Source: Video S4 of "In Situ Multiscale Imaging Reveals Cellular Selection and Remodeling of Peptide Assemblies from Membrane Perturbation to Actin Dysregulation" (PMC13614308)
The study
The authors use electron microscopy, light microscopy and biochemical assays to study how a synthetic peptide, NBD-L4pY, assembles in solution and around cultured Saos-2 human osteosarcoma cells. The peptide carries a fluorescent NBD group, whose signal is sensitive to aggregation, and a phosphotyrosine that phosphatases can remove.

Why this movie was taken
It is part of the live-cell confocal imaging of cells exposed to the peptide. Saos-2 cells were prestained with a plasma-membrane dye described as membrane-impermeable, then given NBD-L4pY (400 µM in the matching figure; not stated separately for the movie). The channel colours are not stated; green is most likely the NBD peptide and red the membrane dye, so overlap would look yellow. It is a single merged panel. The printed clock runs from 0.6 to 30.0 min over 50 frames, about 0.6 min apart. Scale bar 50 µm.

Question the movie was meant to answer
Where are the peptide and membrane-dye signals relative to the cells, and does either distribution or the cells' appearance change during exposure?

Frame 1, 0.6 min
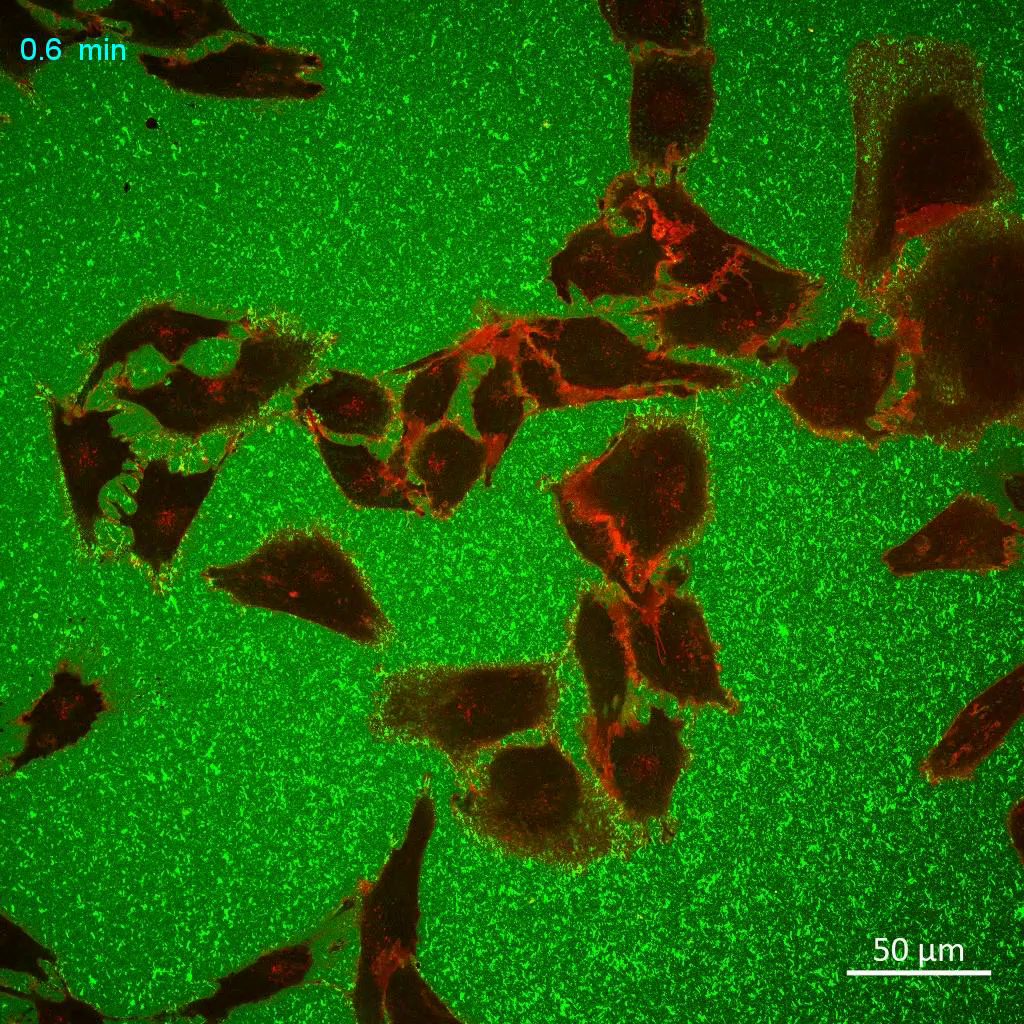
Saos-2 osteosarcoma cells, spread in loose clusters on the dish, have just met a peptide that their own surface enzymes may be able to change. From other work, this line carries abundant alkaline phosphatase, GPI-anchored on the outer face of the plasma membrane. Removing phosphate from NBD-L4pY would strip negative charge and probably favour further assembly near the cells. The movie asks whether peptide then gathers on the membrane or enters, and whether membrane and cell shape respond.

Taking the signal that fills the medium as NBD, the peptide is already partly aggregated: bright specks and short clumps sit in a diffuse haze, far from cells as well as near them, so enzyme at the cell surface need not have made them. The cells still exclude it, their interiors staying dark, which argues for intact membranes. The presumed membrane dye is strongest where neighbours touch or overlap and along thin processes, where membrane is folded or stacked. Small dye spots near cell centres are probably endocytic vesicles loaded during prestaining, since an impermeable dye should enter mainly by that route. Specks coincide with dye along some fringed margins, suggesting early contact, though thin edges and peptide lying above or below them could overlap optically.

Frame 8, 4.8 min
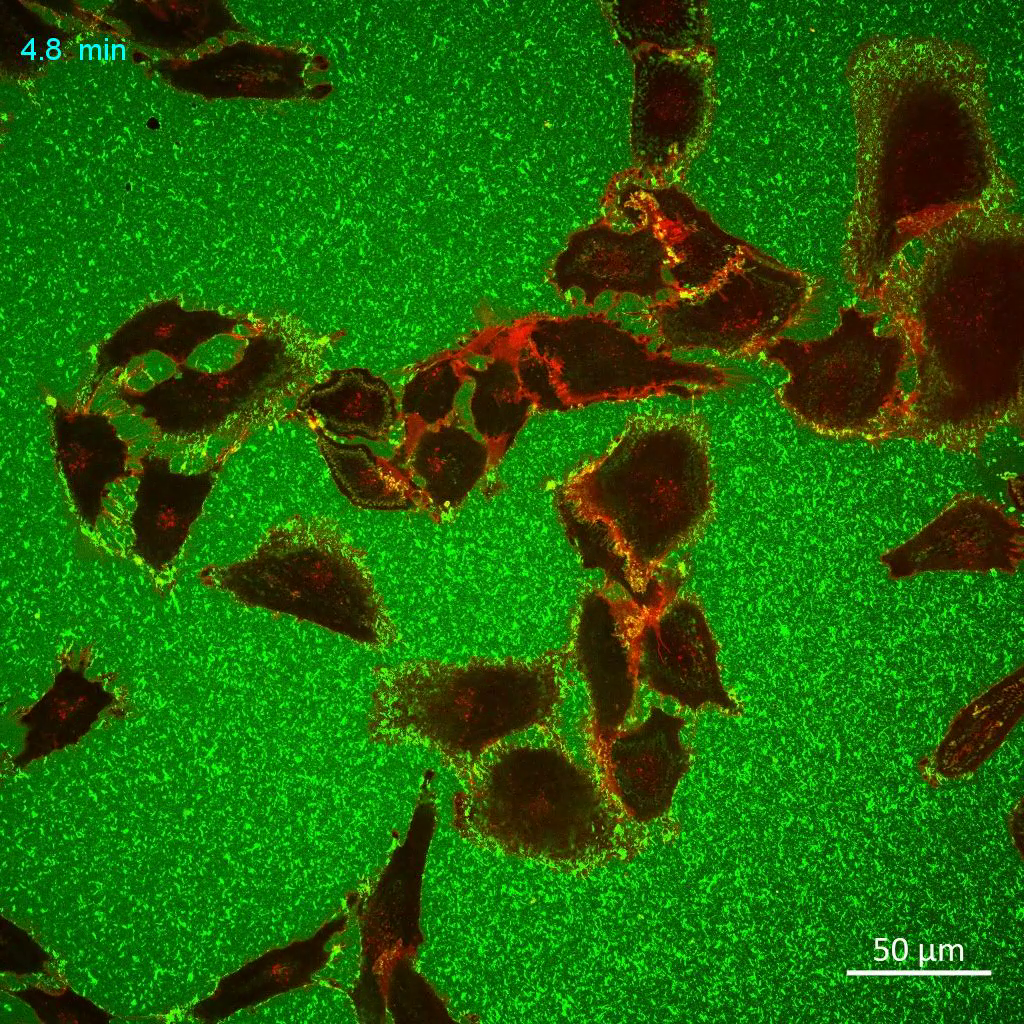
Peptide is now building up at the cell surface, most strongly where neighbours meet. Seams that first carried almost only membrane dye gain overlapping peptide signal, starting at a few fringed margins within the first minutes and spreading to many contacts after about 3 min. Phosphatase on the membrane is probably making a less charged, stickier peptide there, but simple trapping of ready-made clumps in membrane folds would look similar. NBD also brightens on aggregation, so the gain may reflect packing as well as amount.

Several cells now show a beaded peptide line just inside their edge, separated from the medium by a dark rim. This may be peptide on the upper or lower membrane of a thinned or lifting margin; a focus shift could contribute. In the loose ring on the left, the top cell draws in the long tail that reached its neighbour, leaving thin dye-bearing fibres across the gap, so cell edges are already retracting. Cell interiors stay largely dark, with no sign of widespread entry, and the medium shows no obvious depletion.

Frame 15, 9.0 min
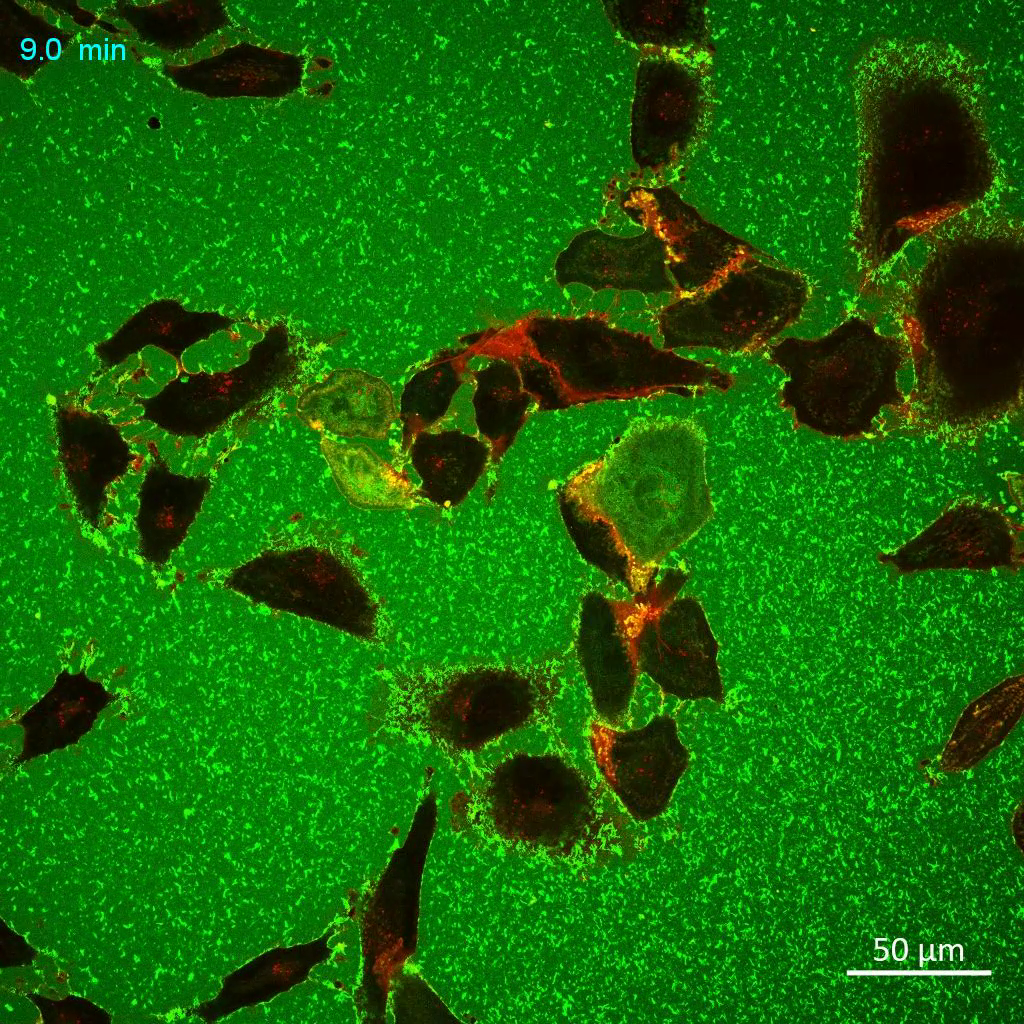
Individual cells are now losing their barrier to the peptide. The lower of two adjoining small cells begins to fill at about 5.4–6 min, the large polygonal cell starts to lighten at about 6.6 min, and the upper small cell has clearly joined by 7.8 min. All three brighten through 9 min, and a few others show a faint haze. The lower small cell already outshines the medium by about 8 min, so peptide is probably binding or assembling inside it rather than just equalising. The signal spreads through the whole cell, while touching neighbours stay dark. Cell-wide filling over minutes, without a preceding rise in vesicles, favours a leaky plasma membrane over endocytosis, probably damaged by adhering peptide; transporter uptake or intracellular NBD brightening remains possible.

Both small cells earlier had the beaded peptide line, so it may mark vulnerable membrane, though other lined cells stay dark. The filled cells keep their outlines. The fringed cells seem to shrink, but a brief focal dip at 7.8 min brings back dye in their outlines, so part of this is focus drift. The ring cells keep drawing apart on thin fibres although their interiors still exclude peptide.

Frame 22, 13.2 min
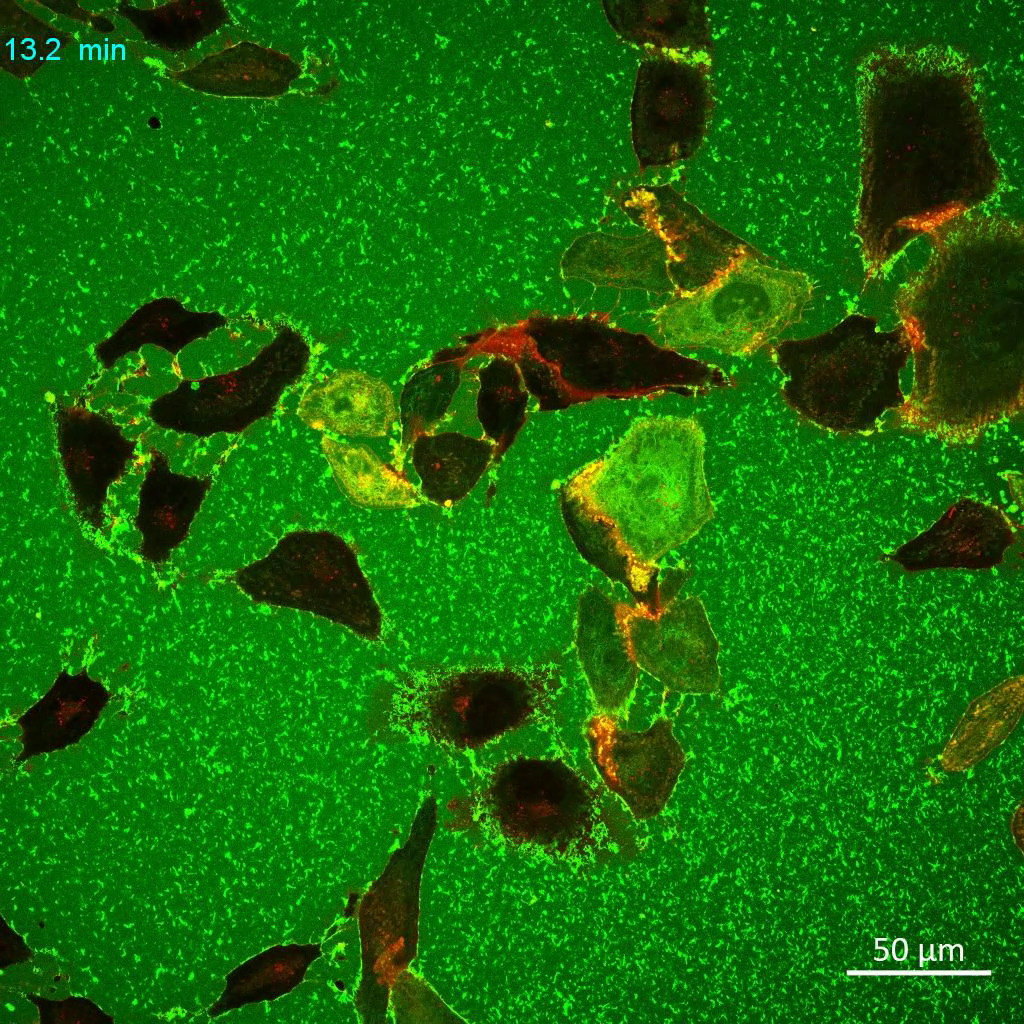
Barrier loss is spreading cell by cell, and peptide now accumulates inside the large polygonal cell as it did in the lower small cell. The polygonal cell passes the diffuse haze outside at about 10 min and reaches nearly one and a half times its brightness, so the peptide is probably binding internal membranes or proteins, or assembling there; NBD also brightens in such settings, so the signal may overstate the amount. In the upper cluster, one cell fills clearly by 11.4 min and strengthens through 13.2 min, leaving a dark, sharply outlined nucleus. Free small peptide should pass nuclear pores, so cytoplasmic binding or larger assemblies are likely.

The pair below the polygonal cell, an elongated cell at the right edge, the large spindle at the lower edge and a large cell at the far right fill more faintly, so leaky cells are already scattered across the field. Several filled cells also gain dye-channel signal, perhaps dye reaching inner membranes, though NBD bleed-through could contribute. Two heavily fringed cells stay dark, so visible surface load alone does not predict entry. The ring cells, still dark, now sit apart with fibres spanning the gaps; a rising focal plane exaggerates but probably does not explain this.

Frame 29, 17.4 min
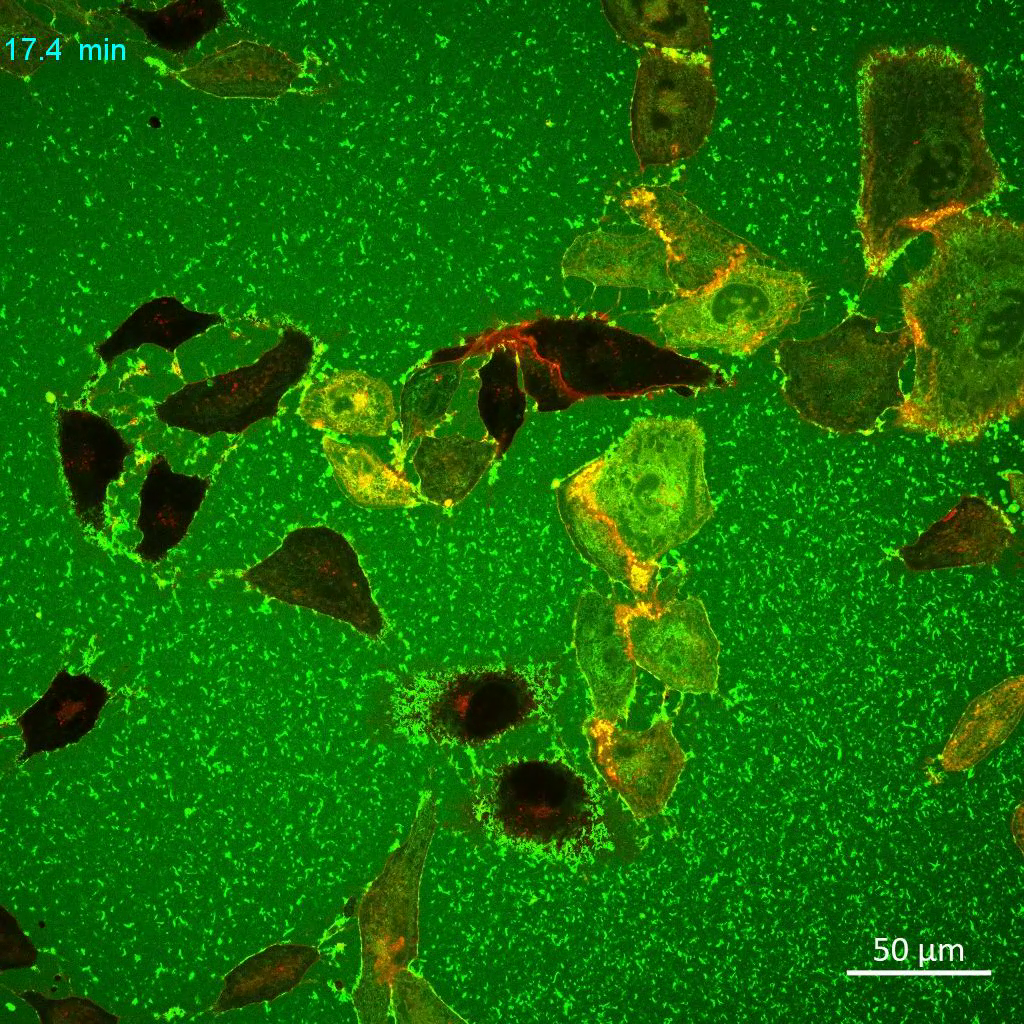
Barrier loss now reaches most cells on the right side of the group and cells elsewhere too. The broad far-right cell fills steadily, its fringed rectangular neighbour admits peptide more weakly, and the cell beside them, which began to lighten at about 13–14 min, is visibly filled by 17.4 min. The partner wrapped around the polygonal cell and the pair below also brighten. Away from them, the large spindle and its neighbours at the lower edge fill clearly, and the solitary triangular cell has gained a faint, even haze. That cell touches no neighbour, so leakage does not need cell contact; conversely, the spindle touching the filled upper cluster stays dark. The loose ring stays mostly dark.

Inside several nuclei, dark lobes, probably dense nucleoli, stand out from a fainter haze. Some peptide may therefore be entering the nucleoplasm, softening my earlier suggestion of nuclear exclusion, though signal above or below the nucleus could contribute. The polygonal cell stops brightening, holding near one and a half times the outside haze, and becomes mottled with dark spots, perhaps swollen organelles or vacuoles. Its dye-channel signal rises meanwhile, so bleed-through alone cannot explain it. The filled cells' outlines hold, without obvious blebbing or collapse.

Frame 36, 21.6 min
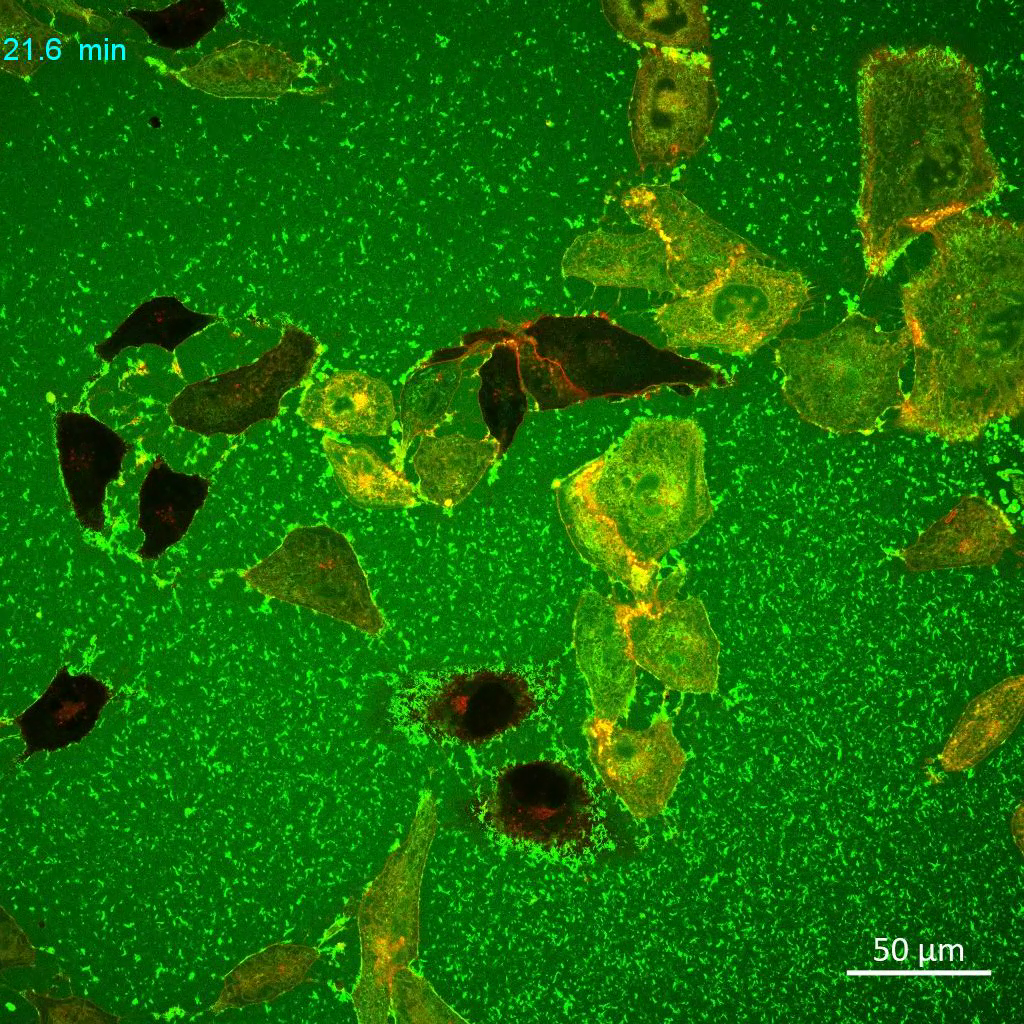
Cells that had begun to leak on the left and lower sides now fill strongly. The solitary triangular cell goes from a faint to an even, clear haze, its signal nearly doubling, and the cells at the lower left edge keep brightening. One elongated member of the loose ring lightens more visibly. The central spindle cell and the dark wedge beside it also begin to lighten from about 20 min, so onset is still occurring in cells that resisted for the whole early period. The other three ring cells and both heavily fringed cells remain dark, suggesting cell-to-cell differences in membrane composition, repair or phosphatase activity. On the right, the rounded cell and its rectangular neighbour keep brightening.

The polygonal cell, an early filler, holds its peptide level relative to the slowly dimming medium, at about one and a half times the haze. Its slight absolute dimming therefore probably reflects bleaching or focus rather than escape, and bound or assembled peptide seems to be retained. A rounded dark body beside its nucleus stands out, probably a vacuole. Leaky cells still hold their outlines, so permeabilisation precedes any collapse. The ring cells stay apart on their fibres.

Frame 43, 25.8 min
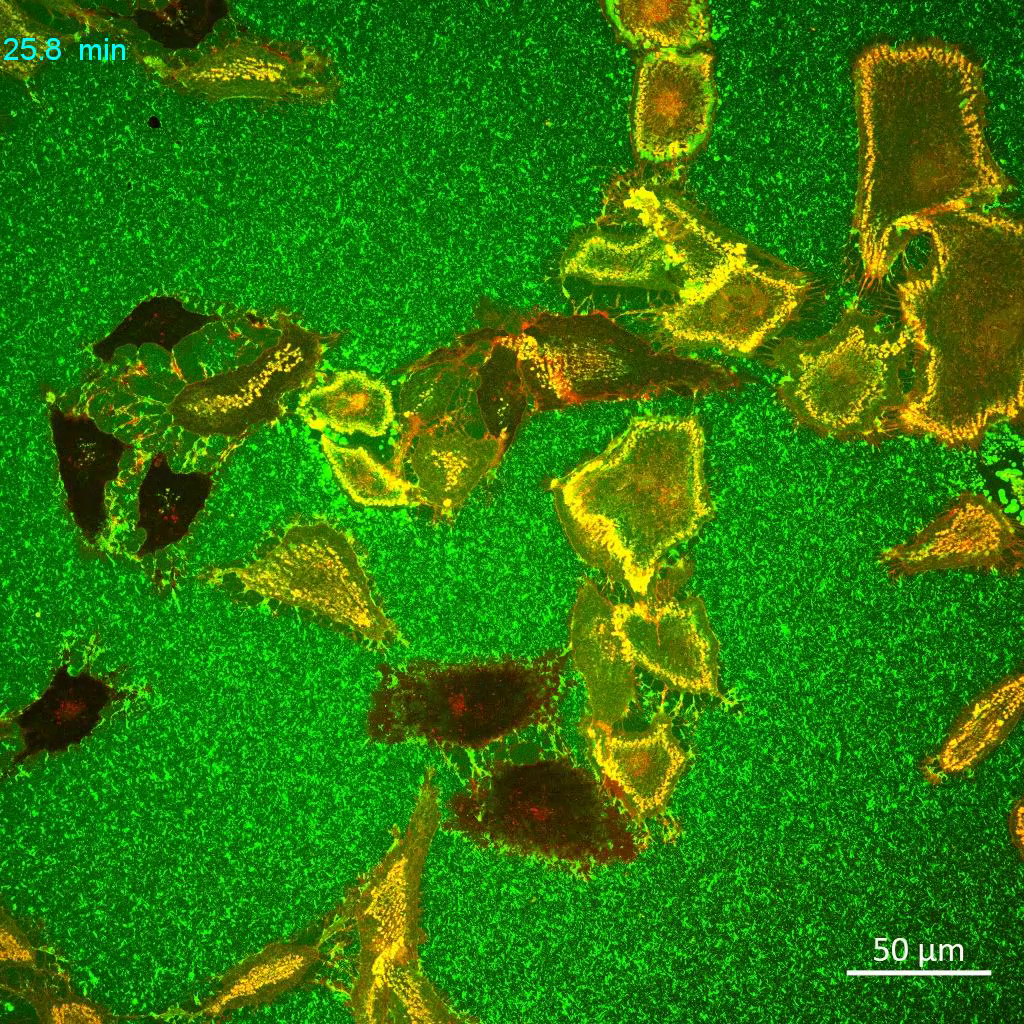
The peptide now shows itself at the ventral surface, where the cells grip the dish. The view is probably sinking toward the substrate: nuclei and nucleoli fade from view in many cells together while several footprints broaden, so this is not real spreading. Peptide and dye overlap there in beads and short rows, forming bands just inside the margins of leaky cells and clusters beneath narrower ones. Peptide has probably lodged in membrane pockets between adhesions, where surface phosphatase could promote assembly, or lies in the cortex just inside the membrane; this view cannot separate the two. The beads sharpen steadily, but focus change prevents separating growth from exposure.

The spindle cell and the wedge beside it keep filling, to about half the outside haze, with bead rows under the spindle. A few beads also lie under two ring cells that remain dark, so deposits need not await filling. The two fringed cells keep dark, largely bead-free undersides; their peptide fringe therefore probably lay over thin margins, and the beaded line noted early was probably this ventral deposit. While the fringed cells regain their broad footprints, the ring cells do not: their tips stay about 20 µm back, joined by fibres. Their retraction is therefore real. Leaky cells remain attached.

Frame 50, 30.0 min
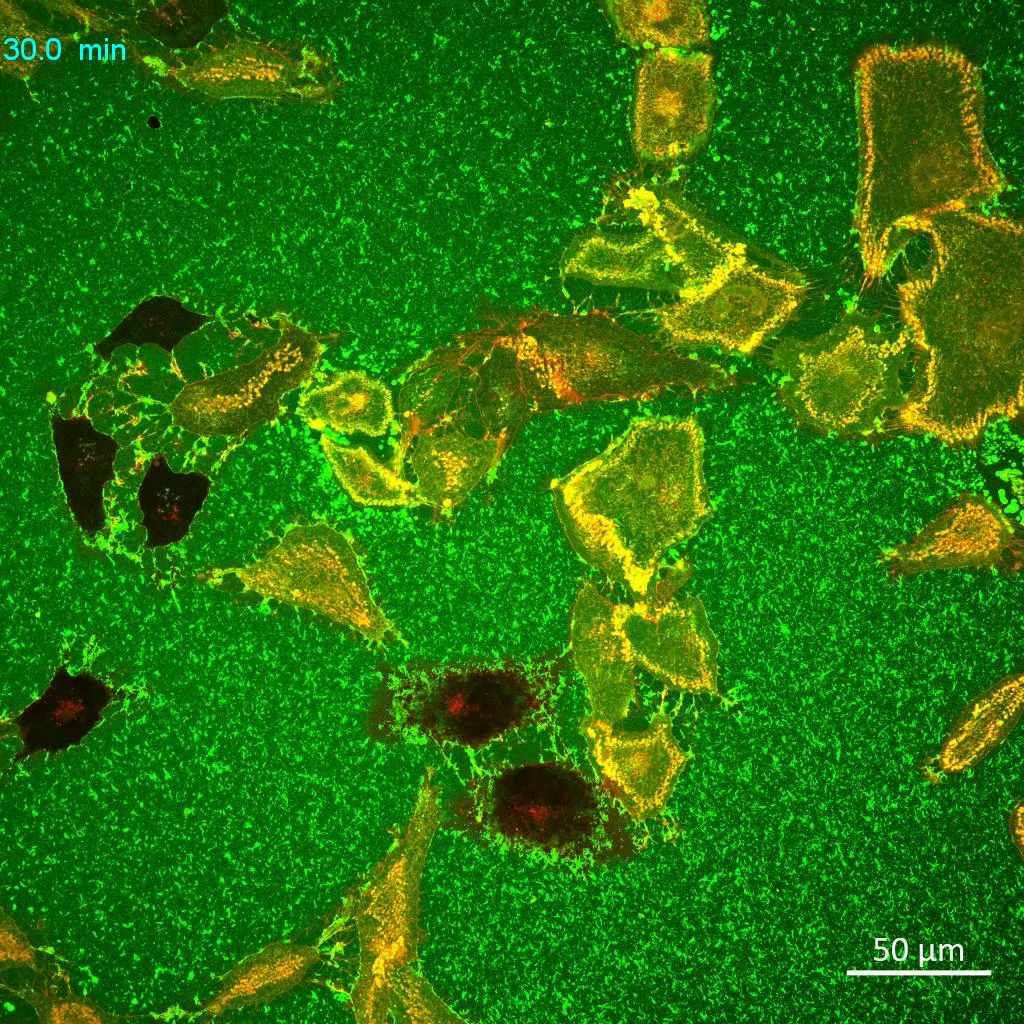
Two more cells in the central cluster have now lost their barrier. The spindle cell and the small dark wedge beside it, half filled at 25.8 min, carry a clear peptide haze by 30 min. Their signal climbs through the interval even though the focal plane sinks until about 28 min and then abruptly rises, so this is a slow fill rather than a product of focus. The fringed pair, three ring cells and the solitary cell at lower left stay dark or nearly so in this same plane, arguing for real filling and for lasting differences in membrane resistance.

The higher plane also tests the ventral deposits: beads under the triangular cell fade to fine streaks, supporting a basal location, while thicker bands elsewhere persist. The fringed cells' apparent shrinkage is optical; peptide forms a mesh over their thin margins while their bodies exclude it. The ring cells, by contrast, stay withdrawn from one another in every plane, although three of the four still exclude peptide. The coarser clumps in the medium cannot be read as growth. Leaky cells remain spread and attached, so permeabilisation is widespread by 30 min, without visible collapse; eventual death is untested here.

